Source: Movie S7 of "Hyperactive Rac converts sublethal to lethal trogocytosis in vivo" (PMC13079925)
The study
The authors examine how border cells, a small group of migratory somatic follicle cells in the Drosophila ovary, interact with the much larger germline nurse cells, and what changes when the small GTPase Rac is made constitutively active in the border cells. The nurse cells are polyploid and joined to one another and to the oocyte by cytoplasmic bridges.

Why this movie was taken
It is the second higher-magnification example of an egg chamber in which slboGal4 drives UAS-RacG12V (constitutively active Rac) in border cells; a control is filmed separately. Green: border cell membranes (slbo4XPH-EGFP). Cyan: nurse cell membranes (UMAT-Lyn-TdTomato, germline-specific). Magenta: histone in nuclei (Ubi-Histone-RFP, ubiquitous promoter). Single panel; each frame is a maximum z projection, one every 6 min, with the printed clock running from 0 to 114 min. Channels were spectrally unmixed, so brightness should not be compared between movies. Scale bar 20 µm.

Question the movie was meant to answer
How do border cells expressing active Rac interact with neighbouring nurse cells, and what, if anything, happens to nurse cell membranes and nuclei over time?

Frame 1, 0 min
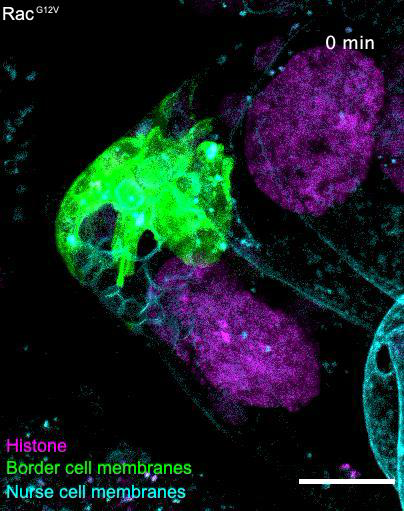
Border cells normally leave the follicular epithelium at the anterior tip of the egg chamber and squeeze between the germline nurse cells toward the oocyte. Rac drives the actin-rich protrusions they use to do it, usually one or two at the leading edge, and locking Rac on is known to disrupt the migration [PMC9858088]. Nurse cells, huge and polyploid, supply the oocyte through cytoplasmic bridges, so damage to one could spread to its sisters. The experiment asks whether the actin machinery that pulls border cells between nurse cells can turn against those neighbours; related work has linked hyperactive Rac to engulfment of living cells.

At 0 min the border cells form a broad, lobed mass capping the nurse cells, probably still at the anterior tip, with finger-like protrusions at several edges. Germline Lyn-TdTomato marks puncta and rings up to about 6 µm across within the cluster. Puncta alone are not a Rac effect, because control border cells are packed with them; the larger rings are unusual and may be engulfed nurse cell membrane, although a z projection could overlay material lying above or below. Beside the cluster, nurse cell membrane forms a foam of small loops instead of a smooth boundary, so the contact is probably already disturbed. The two large nurse cell nuclei nearby are filled with histone; the nearer is elongated, about 43 by 23 µm where control nuclei are nearly round, with its end under the cluster, so it may already be squeezed.

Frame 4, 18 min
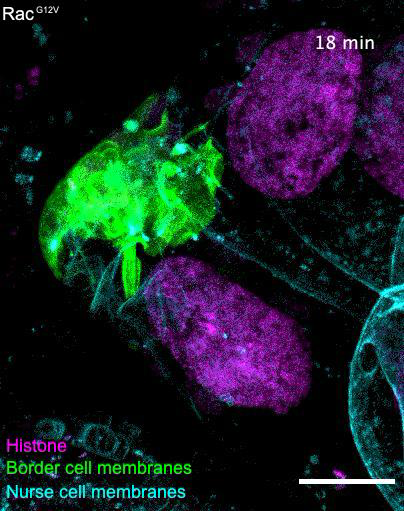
The border cells are reworking their contact with the nearest nurse cell, and the nurse cell membrane there changes shape along with it. The slender process at 0 min branches at its tip among the membrane loops by 6 min, then becomes a thick, ridged column that is still extended at 18 min. Locked-on Rac probably sustains this by driving actin assembly through Scar/WAVE and Arp2/3.

Around the column, the foam of loops gives way to a few long strands or folds running beside it, as if the nurse cell membrane were being pulled taut; loops merging, rupturing or leaving the imaged depth could look similar. The lobe that overlapped the near nucleus has drawn back, leaving a gap, so their contact was not stable.

Bright Lyn-TdTomato puncta persist in the cluster and at the column's base, but the large ring is no longer distinct, which could mean collapse, processing or movement. Both nuclei keep their histone and compact outlines, so any damage so far appears limited to membrane.

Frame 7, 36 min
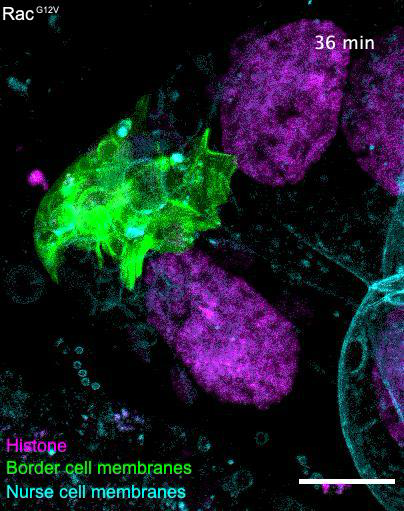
The border cells now hold rounded compartments lined by germline Lyn-TdTomato, which strengthens the case that they take in nurse cell membrane. Curved profiles sharpen by 24 min, and one becomes a ring about 9 µm across that persists from 30 to 36 min. Hyperactive Rac could build such compartments by driving actin-rich cups around bits of the neighbour, although nurse cell membrane folded into the cluster, still connected, would look similar in projection.

The border cells also extend again: the column broadens into a ribbed bundle with thin spikes beside it, one lobe clearly overlaps the near nucleus again by 30 min, and a sheet reaches the edge of the farther nucleus by about the same time and is spiky by 36 min.

Meanwhile the nurse cells' long strands beside the column give way to a faint mesh. Their boundaries running away from the cluster also become fainter, but a thick nurse cell boundary well away from the border cells dims to a similar degree, so fading or drift in depth explains this better than membrane loss. Both nuclei remain compact and histone-filled.

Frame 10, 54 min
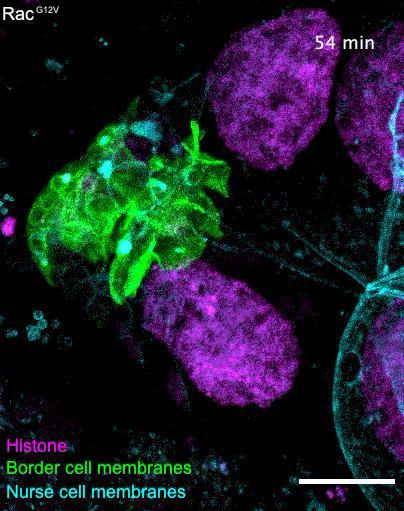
The border cells are turning one protrusion into what looks like an engulfing cup. The ribbed column widens by 42 min, separates into two thick flanks by 48 min, and by 54 min forms a long pouch around a darker interior, with a bright Lyn-TdTomato body near its base. Constitutively active Rac probably drives actin assembly along the pouch walls, as in phagocytic or macropinocytic cups; a folded sheet seen in projection could look similar, and closure is not shown.

The nurse cell membrane lining the large ring becomes patchy, though its outline can still be followed, while compact bright bodies persist or appear in the cluster. These could be compacted internalised membrane, but they cannot be traced confidently to that ring.

The spiky sheet becomes notched and loses contact with the farther nucleus, which shifts away and lies about 2 µm from it by 54 min, whereas the rounded lobe still abuts the near one. Both nuclei retain histone and intact outlines. The faint distant nurse cell boundaries largely persist.

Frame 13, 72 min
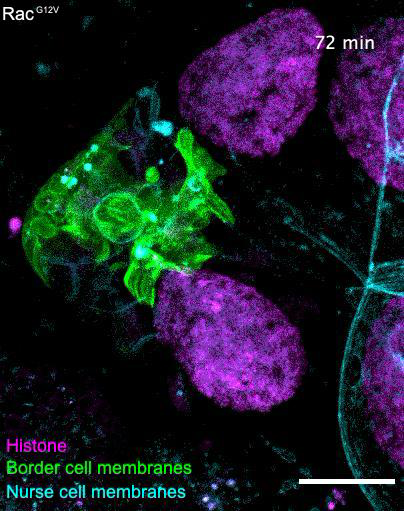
The border cells keep a large germline-lined compartment at their core while pulling back the protrusion that looked like an engulfing cup. The compartment, probably the ring first seen at 30 min, has a sharp Lyn-TdTomato outline again by 60 min that stays nearly continuous to 72 min, about 10 µm across, so its patchy phase was not a breakdown. Border cell membrane signal fills it, so it could equally be a border cell process pushing into a nurse cell.

The pouch shortens by 60 min into a folded fan, and its Lyn-TdTomato body ends up at the base, consistent with inward transport of captured membrane, though closure was never seen. Above, a patch of nurse cell membrane condenses into a compact body, while loops beneath the cluster give way to strands.

A finger thickens beside the farther nucleus, which shifts toward the cluster. Of two distant boundary strands, the one beside the near nucleus has gone by 72 min while the other stays, which could be local membrane loss or drift out of the imaged depth. Both nuclei keep their histone.

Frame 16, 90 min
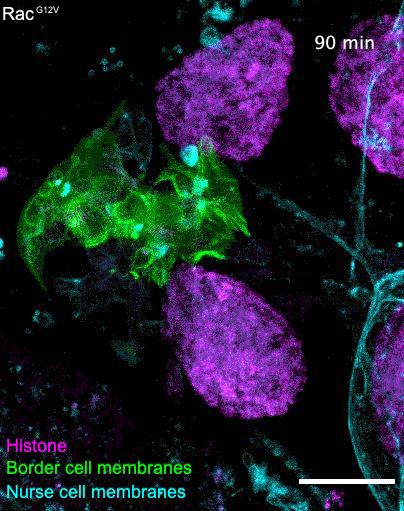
The border cells are closing in on a compact piece of nurse cell membrane and on the farther nucleus together. The finger beside that nucleus fans into a broad, ribbed sheet, consistent with Rac-driven branched actin. By 78 min a side spike touches the bright Lyn-TdTomato body; the body deforms at 84 min, then rounds up between two projections at 90 min. That resembles capture in progress, though enclosure is not shown. The sheet's tip reaches the nucleus at 78 min and overlaps it further by 90 min, helped by the nucleus shifting toward the cluster.

The core ring, still about 10 µm across at 78 min, is lost by 84 min, so that compartment collapsed, was remodelled or left the imaged depth. The former pouch shrinks further, and the body at its base is smaller by 90 min.

Larger germline membrane clumps gather on the outer side of the farther nucleus from 84 min, perhaps nurse cell membrane breaking up, or deeper material drifting in. The boundary strand that vanished beside the near nucleus stays absent.

A first nuclear change appears away from the cluster. In a third nurse cell nucleus, across a nurse cell boundary from the farther one, the histone signal rises by about a quarter between 78 and 90 min with no visible border cell contact. The farther nucleus is only slightly brighter and smaller by 90 min, and the nearer, tapering toward the cluster, is unchanged.

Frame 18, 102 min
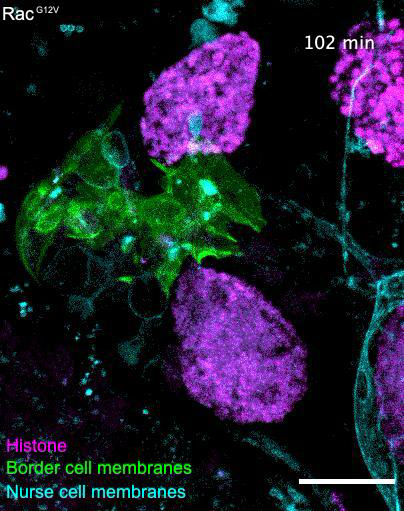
Nurse cell chromatin is now plainly condensing, so the damage no longer looks limited to membrane. In the farther nucleus, under the border cells' ribbed sheet, histone gathers from a fine texture into coarse clumps and brightens by almost half, and the nucleus contracts to about 87% of its width. The third nucleus, which began to change first, is already coarse at 96 min and breaking into round balls by 102 min, still without visible border cell contact. The near nucleus, still touching the cluster, stays fine-grained and no brighter, so contact is neither needed nor enough. In another egg chamber of this genotype, nurse nuclei well away from the border cells condense too. A breached membrane could compact chromatin through ion influx or ATP loss, and cytoplasmic bridges could spread this between sisters; a death programme is another possibility.

The sheet broadens and presses against the nucleus, whose end flattens. The rounded Lyn-TdTomato body disappears from its notch by 96 min, while one body overlaps the nucleus and another elongates within the sheet; which it became is unclear.

Beside and beneath the cluster, nurse cell membrane rounds into rings tethered by strands, consistent with vesiculation.

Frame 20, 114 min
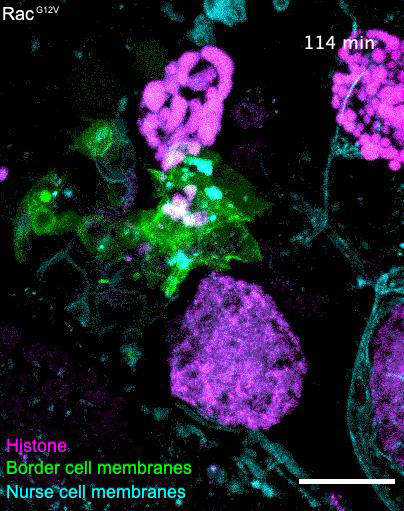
Chromatin now leaves the farther nurse cell nucleus on the side the border cells press on, and pieces of it end up in the border cell area. By 108 min, strands of histone reach about 10 µm out of the nucleus's flattened end into the ribbed sheet and end in clumps. By 114 min the strands have gone and the clumps are compact bodies, as bright as the nucleus and separate from it, but hardly farther in. The connecting strands make simple overlay, or condensing border cell nuclei, unlikely; a small, dim nucleus, probably a border cell's, is also visible apart from them. Rac-driven actin could pull the chromatin out, or the collapsing nucleus could spill it against the sheet; that the third nucleus shows no such strands favours a local pull. The nuclear envelope, unlabelled here, has presumably failed; in starvation-induced mid-oogenesis death the lamina also breaks down as chromatin condenses [PMC8228772]. Full enclosure isn't resolved.

The remaining chromatin collapses into thick ropes and globules as the nucleus shrinks further. In the third nucleus the balls enlarge, consistent with a shared death signal or ionic change. The near nucleus rounds up, brightens by about a tenth and becomes slightly coarser, perhaps an early response.

The border cell cluster thins, leaving one rounded portion apparently isolated, while the nurse cell rings beneath it give way to strands. The nurse cell boundary that still ran toward the cluster is reduced to a short stump, by loss or drift.

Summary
Border cells normally squeeze between germline nurse cells using Rac-driven, actin-rich protrusions. With Rac locked on, the border cells stayed where they were, probably at the anterior tip, and kept extending and withdrawing fingers, ribbed sheets and a cup-like pouch on several sides. At 0 min the nurse cell membrane beside them was already a foam of loops, and germline Lyn-TdTomato puncta and rings lay within the cluster. One germline-lined compartment, 8 to 10 µm across, could be followed from about 30 to 78 min and was gone by 84 min. The nurse cell membrane around the cluster went from loops to strands and a mesh, later forming rings and clumps.

The large nurse cell nuclei looked unchanged until about 78 min. A third nucleus, with no visible border cell contact, began to brighten by 84 to 90 min, and the farther nucleus, overlapped by a border cell sheet, followed within about 6 min. By 102 min both had clumped chromatin. By 114 min they had become ropes and balls, and compact histone bodies lay within the border cell area. The near nucleus, beside the cluster for most of the movie, rounded up and stayed mostly fine-grained. Active Rac probably acts through branched actin, which is not labelled here.

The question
The movie answers partly. Border cells with active Rac repeatedly contact and remodel nurse cell membrane and appear to take it in (0, 36 and 72 min), but projections cannot prove enclosure. Control border cells also fill with germline puncta, so the large rings, not the puncta, mark the difference; a single-plane movie of this genotype does show germline-lined rings of about 5 µm inside border cells. Nuclear change is clear: two nurse cell nuclei lose their fine texture between 90 and 114 min, which the control nuclei do not do. Strands running from the nucleus at 108 min and separate bodies at 114 min, far brighter than the small dim nuclei in the cluster, indicate that the bodies are nurse cell chromatin, though whether it is pulled or spilled, and fully enclosed, is open.

Direct contact does not explain the collapse. The untouched nucleus changed first and a touched one hardly changed. In other chambers of this genotype, nurse nuclei far from the border cells condense, and posterior nuclei lose a nuclear-localised GFP before anterior ones. That fits a death process spreading through the germline, with chromatin capture at the border cells coming after it.

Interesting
1. Two nurse cell nuclei collapse almost together, the untouched one slightly ahead, while the near nucleus is largely spared. A death signal or ionic change may follow particular cytoplasmic bridges. The order is fairly clear, the cause uncertain. Mapping the bridges while imaging calcium, a caspase reporter and a dye that enters leaky cells would test this.

2. Between 54 and 90 min the farther nucleus moves about 12 µm toward the chamber's anterior relative to the near nucleus, closing on the cluster's centre by about 8 µm, before its chromatin clumps. Border cells could be pulling on it, or its own cell could be losing volume or anchorage. I am moderately sure of the movement, though tissue drift contributes. Imaging nuclear envelope and actin in 3D, then cutting the sheet by laser, would separate these.

3. The border cell cluster's area falls by roughly a quarter from 96 to 114 min, and one portion looks isolated. Active Rac may weaken cohesion, or border cells may be dying, fading or leaving the imaged depth. Confidence is low. E-cadherin, a border cell nuclear marker and a viability reporter in full z stacks would distinguish these.

